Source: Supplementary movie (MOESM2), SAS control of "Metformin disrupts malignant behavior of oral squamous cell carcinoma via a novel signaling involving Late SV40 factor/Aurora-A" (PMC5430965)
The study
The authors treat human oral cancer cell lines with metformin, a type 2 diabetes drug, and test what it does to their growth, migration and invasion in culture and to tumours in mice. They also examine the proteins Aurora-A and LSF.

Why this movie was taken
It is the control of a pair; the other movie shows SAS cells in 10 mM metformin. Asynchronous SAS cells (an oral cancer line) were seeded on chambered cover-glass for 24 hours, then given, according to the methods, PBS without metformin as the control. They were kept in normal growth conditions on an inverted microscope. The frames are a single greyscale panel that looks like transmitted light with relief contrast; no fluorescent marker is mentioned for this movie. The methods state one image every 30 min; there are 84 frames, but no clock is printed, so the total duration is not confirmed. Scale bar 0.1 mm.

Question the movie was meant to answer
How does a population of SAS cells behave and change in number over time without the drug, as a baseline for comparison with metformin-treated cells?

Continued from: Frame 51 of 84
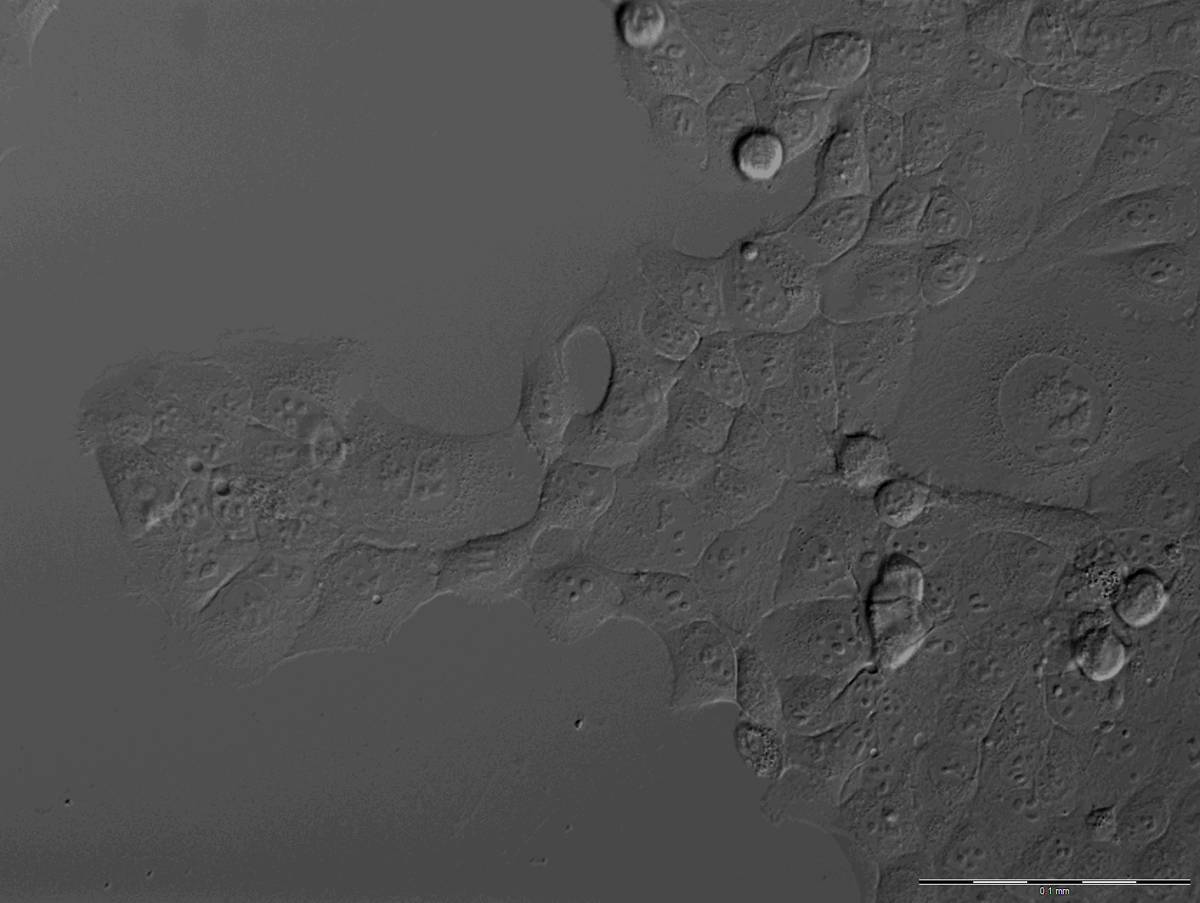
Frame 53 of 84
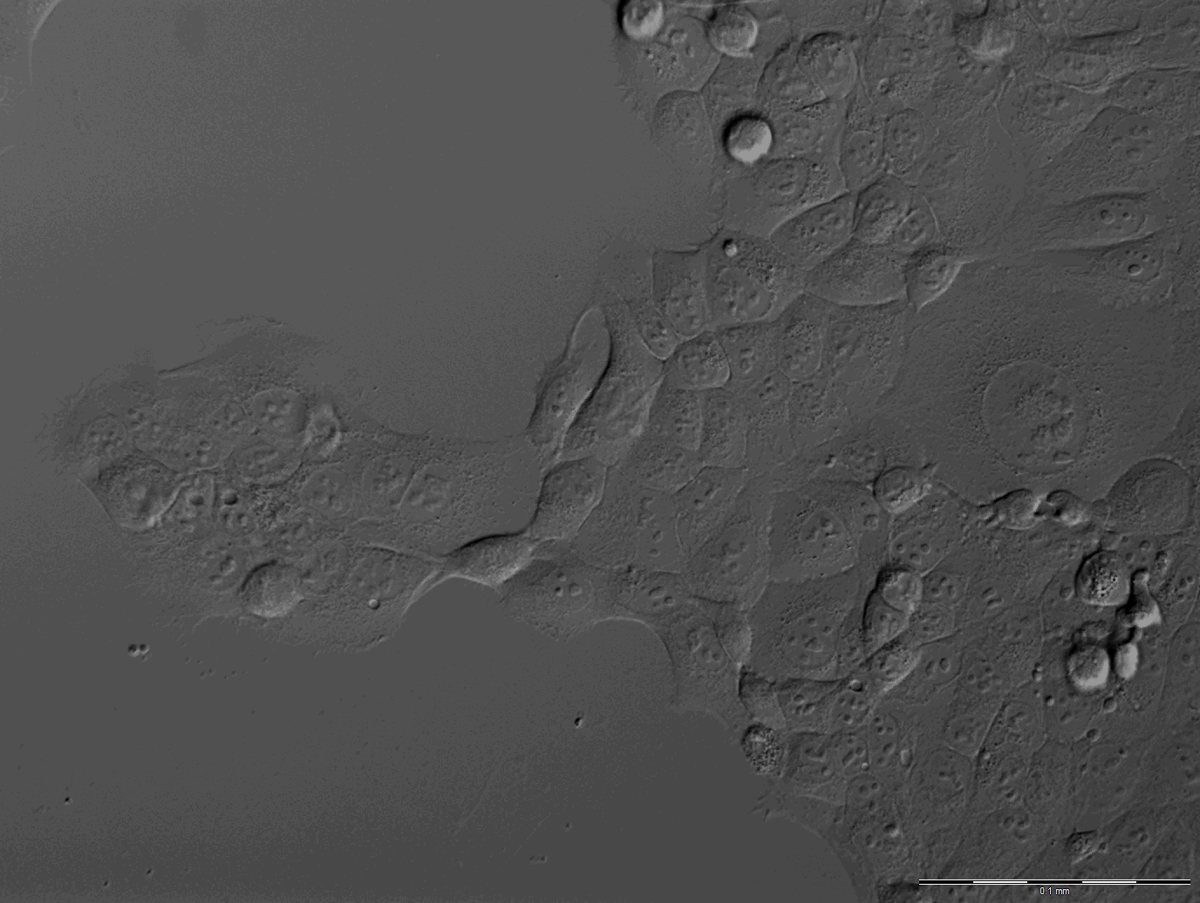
Division continues alongside respreading, and cell shape beforehand does not prevent it. Beneath the giant cell, a long, strap-like cell retracts into a thick body within one frame, then pinches into two small linked cells in the next, consistent with rounding through cytokinesis in about 1 h. Of the two raised cells just beside it, the upper rounded only briefly and is already a flat, nucleated cell, consistent with a quick division although I cannot identify a sister. The lower is the lens-shaped cell of the piled column, raised for several hours with a visible nucleus, so it is a poorly spread interphase cell. The lower part of the column is flattening, which supports slow respreading there.

At lower right, a granule-rich cell rounds beside the earlier two spheres; one sphere is replaced by irregular, bright bodies, so cytokinesis or a failing division is possible. The long-rounded rim cell is still spherical after about 3 h, strengthening the case for mitotic delay.

Two bridge cells and one left-island cell thicken, suggesting mitotic entry. A rim cell spreads into the upper notch, while the bridge opening narrows, probably as its left-hand cell spreads.

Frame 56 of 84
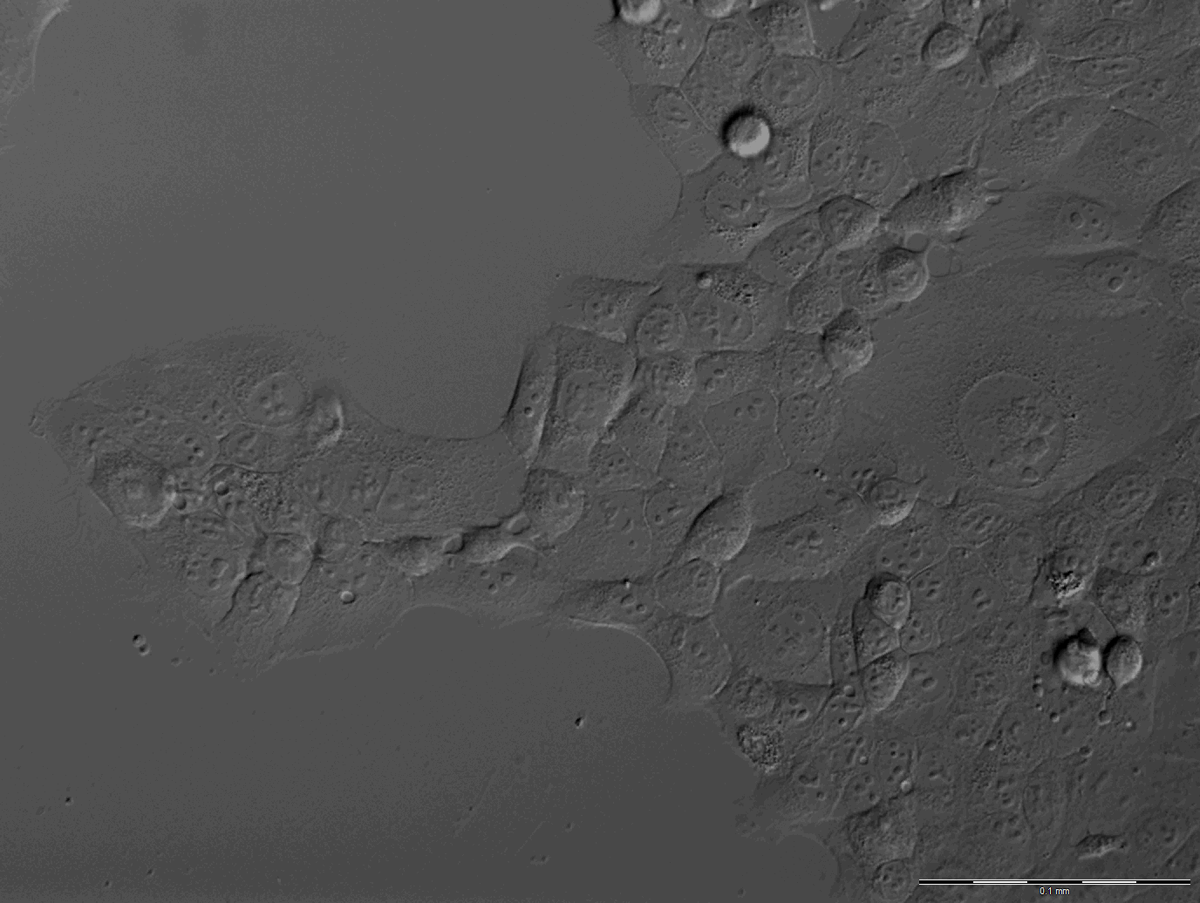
The sheet shows two speeds at once: most mitotic cells finish and flatten within an hour or so, while a few stay rounded. The linked pair beneath the giant cell flattens within one frame and then shows two nuclei, confirming division. The granule-rich cell's irregular bright neighbour also gives way to flatter cells, favouring cytokinesis over failure there, but the two spheres below remain round. The lower thickened bridge cell rounds up, then becomes two linked cells. The left-island cell is replaced by two adjoining nucleated cells, consistent with division although no cleavage was caught. The long-rounded rim cell is still a smooth sphere after at least 4 h, so it is probably arrested in mitosis or dying.

Two cells at the upper border of the giant cell retract and round; small round gaps open beside one, where retraction fibres remain, as it probably enters mitosis. The bridge opening has closed. The giant and solitary granular cells still do not divide.

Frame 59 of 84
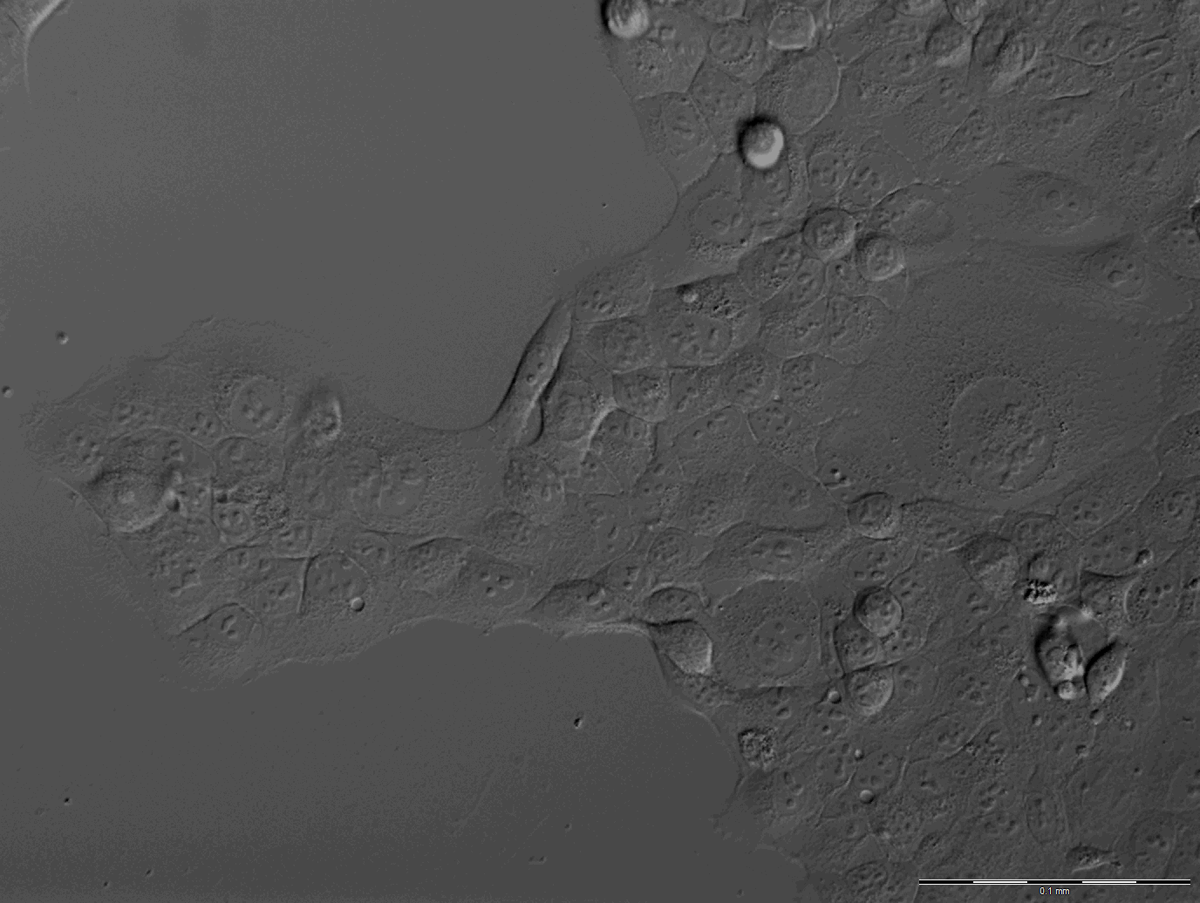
Divisions begun earlier are finishing, so this is not a lull in growth. In the central sheet, a cell that had lost its nucleoli and rounded gives two low bodies and then two small nucleated cells, about 1.5 h after it thickened. The thick cell above the giant cell contracts into two knobs, stretching fibres across several gaps; one frame later the gaps have closed. A small nucleated cell and a flat cell with a large oval nucleus then lie near its site. Because its nucleoli had faded before it thickened, division fits better than a passing contraction, although the sisters cannot be paired securely. Nearby raised cells show intact nuclei and nucleoli, so height alone does not mark mitosis here.

The linked bridge cells first stretch out, then flatten into nucleated cells, supporting division and widening the bridge. A rim cell at its base has just thickened, outcome open.

At lower right, the two spheres diverge: one becomes a pointed, partly spread cell, while the other throws out a long protrusion and then becomes irregular and vesiculated, possibly dying. The long-rounded rim cell has stayed spherical for at least 5.5 h, strengthening arrest or death. The giant and solitary granular cells are unchanged.

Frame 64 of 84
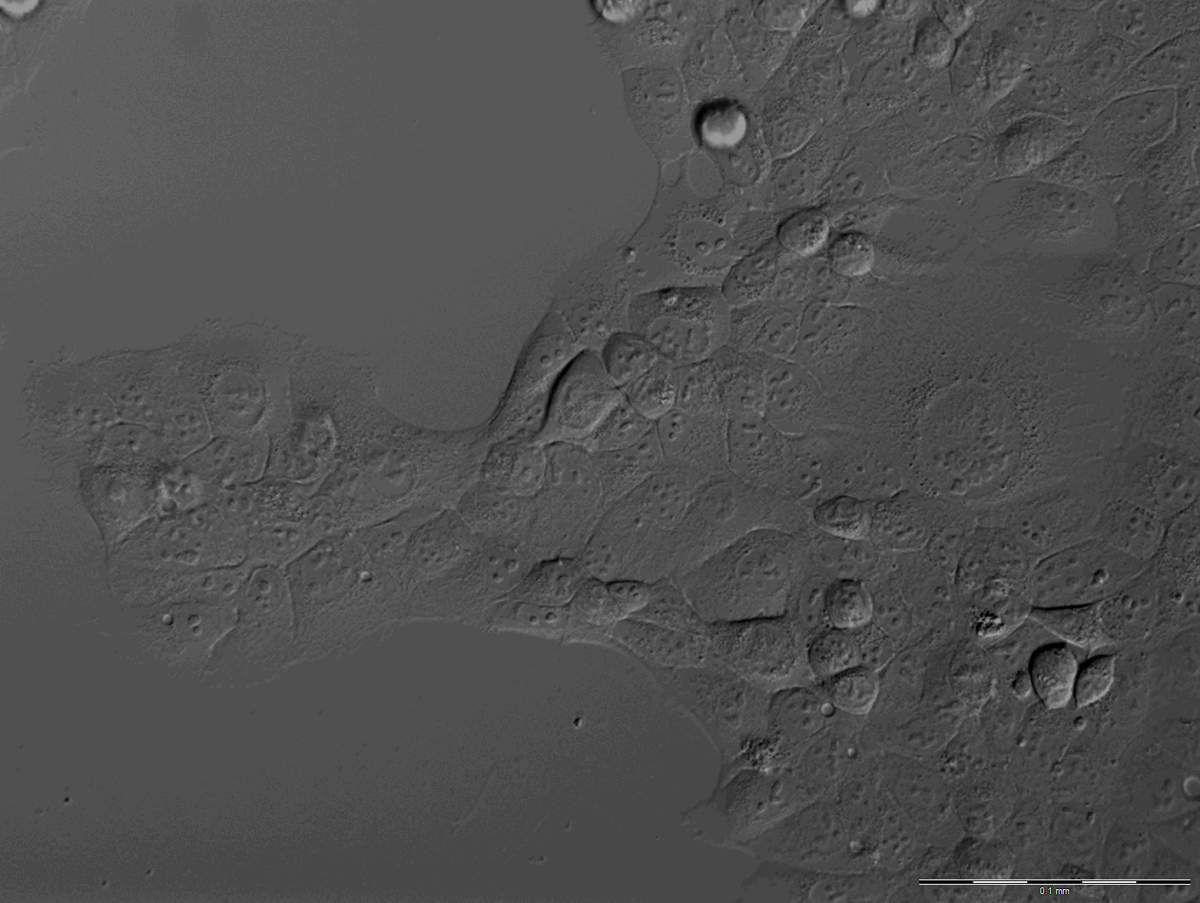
The sheet keeps dividing and also drifts as a unit toward the left island. The giant cell's nucleus and its neighbours shift about 12 µm together while particles on the glass stay put, so this is real tissue movement, probably rim traction transmitted through cell-cell junctions.

The thick cell at the bridge base rounds, pinches one frame later (about 30 min) and gives two small cells that respread among the rim cells within about 1.5 h. Beside the long-rounded rim cell, a flat neighbour becomes a sphere within one frame, turns irregular, then flattens, closing the gap it had opened; this probably is another division.

The long-rounded cell is still spherical after at least 8 h, carried along by the sheet, so arrest or death remains likely. At lower right, the vesiculated cell I called probably dying regains a smooth outline beside its partner, so that reading was premature. A left-island cell flattens to reveal an intact nucleus. The piled pair stays raised, and the giant cell does not divide.

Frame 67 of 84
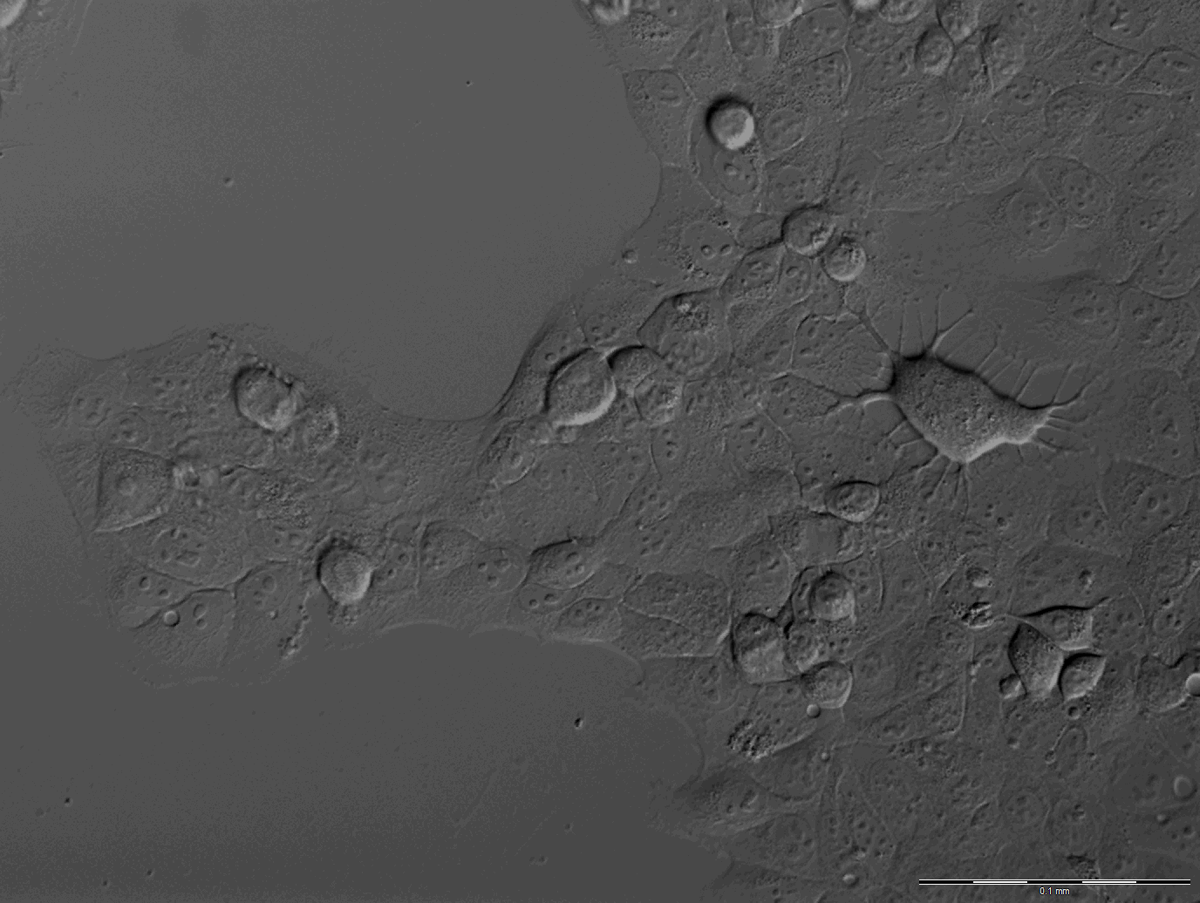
The giant cell, inert until now, has probably entered mitosis. Its nucleoli and nuclear outline fade one frame before the whole cell collapses, within 30 min, from a broad flat sheet into a thick, granular body with no visible nucleus. Retraction fibres radiating over its former territory show that its adhesions are released unevenly while its cortex contracts. Being large and probably polyploid therefore does not bar it from cycling, though no cleavage is seen yet, and contraction or death remains possible.

Smaller cells are rounding too. In the left island, two flat cells become spheres in the same frame; the upper then blebs, perhaps at cytokinesis, while the lower stays round, trailing a retracted tail at the free rim. Beside the piled column, a flat cell rounds and, two frames later, shows a band or cleft, so it is probably at metaphase or dividing. The thick cell at the bridge rim has also rounded up.

The long-rounded cell remains spherical after about 9.5 h. The lower-right pair stays angular and attached, not disintegrating.

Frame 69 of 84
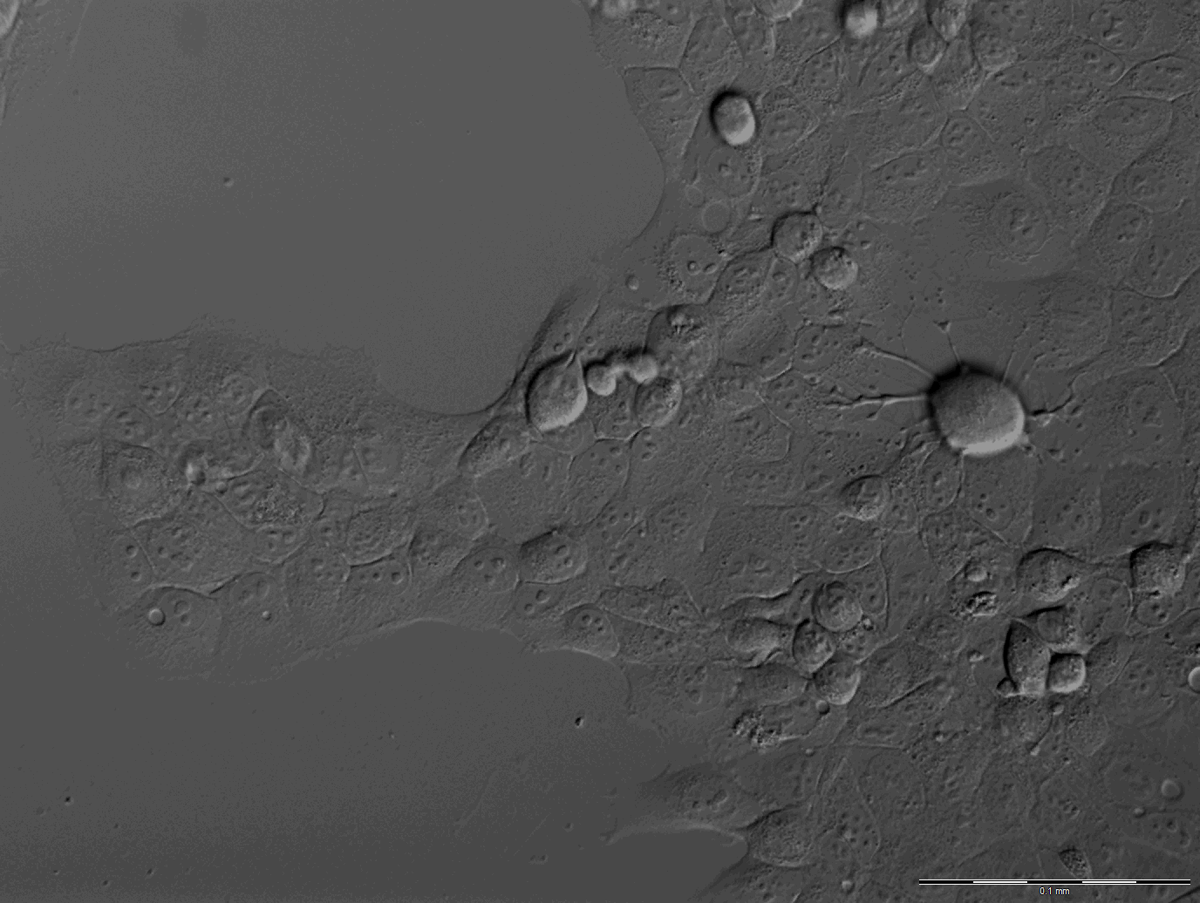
The giant cell has now completed mitotic-like rounding, but slowly. Its granular, angular body becomes a smooth oval and then a near-sphere about 33 µm across, over roughly 1 h after its collapse, while most retraction fibres detach and a few persist on its left. That rising cortical tension fits mitosis better than a passing contraction, yet no furrow is visible, so division is still unproven.

Smaller cells finish sooner. Both left-island spheres flatten within one frame, leaving small nucleated cells, consistent with division. The banded cell beside the piled column is replaced by two lower, adjoining bodies, probably daughters. Beside the still-round bridge-rim cell, a neighbour becomes a sphere and then two small linked spheres, probably late cytokinesis.

Above the lower-right cluster, a long cell with a narrow waist contracts into two thick bodies joined by a strand. They may be daughters still tethered, or contracting neighbours. The long-rounded cell becomes slightly oval, but does not divide after about 10.5 h.

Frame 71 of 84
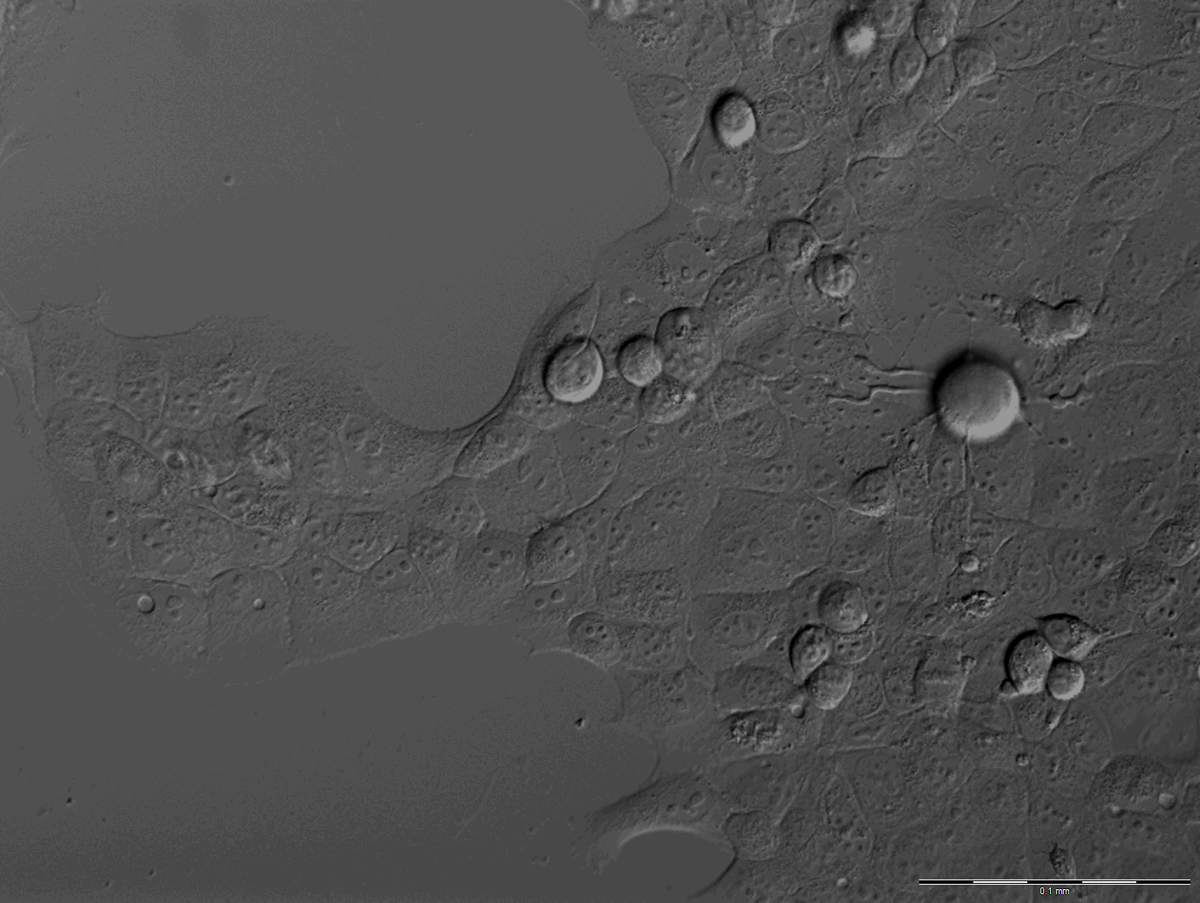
Successful division and possible failure now appear side by side. Above and to the right of the giant cell, a flat cell thickens in one frame and is bilobed with a deep cleft in the next, consistent with furrowing within about 1 h. By contrast, the two small linked spheres beside the bridge-rim cell draw together, then give way to one larger sphere. My reading of late cytokinesis may therefore be wrong: the furrow may have regressed, which could leave a binucleate cell, though one daughter may instead have slipped under its neighbours.

The giant cell rounds into a nearly perfect sphere still anchored by a few retraction fibres, but shows no furrow about 2 h after collapse. Prolonged mitosis fits, perhaps because a polyploid chromosome set is slow to align; arrest is also possible.

The two strand-linked bodies flatten again at lower right, so they were daughters or cells in transient contraction. The long-rounded cell remains undivided at about 11.5 h. The lower rim advances in an arch over free glass.

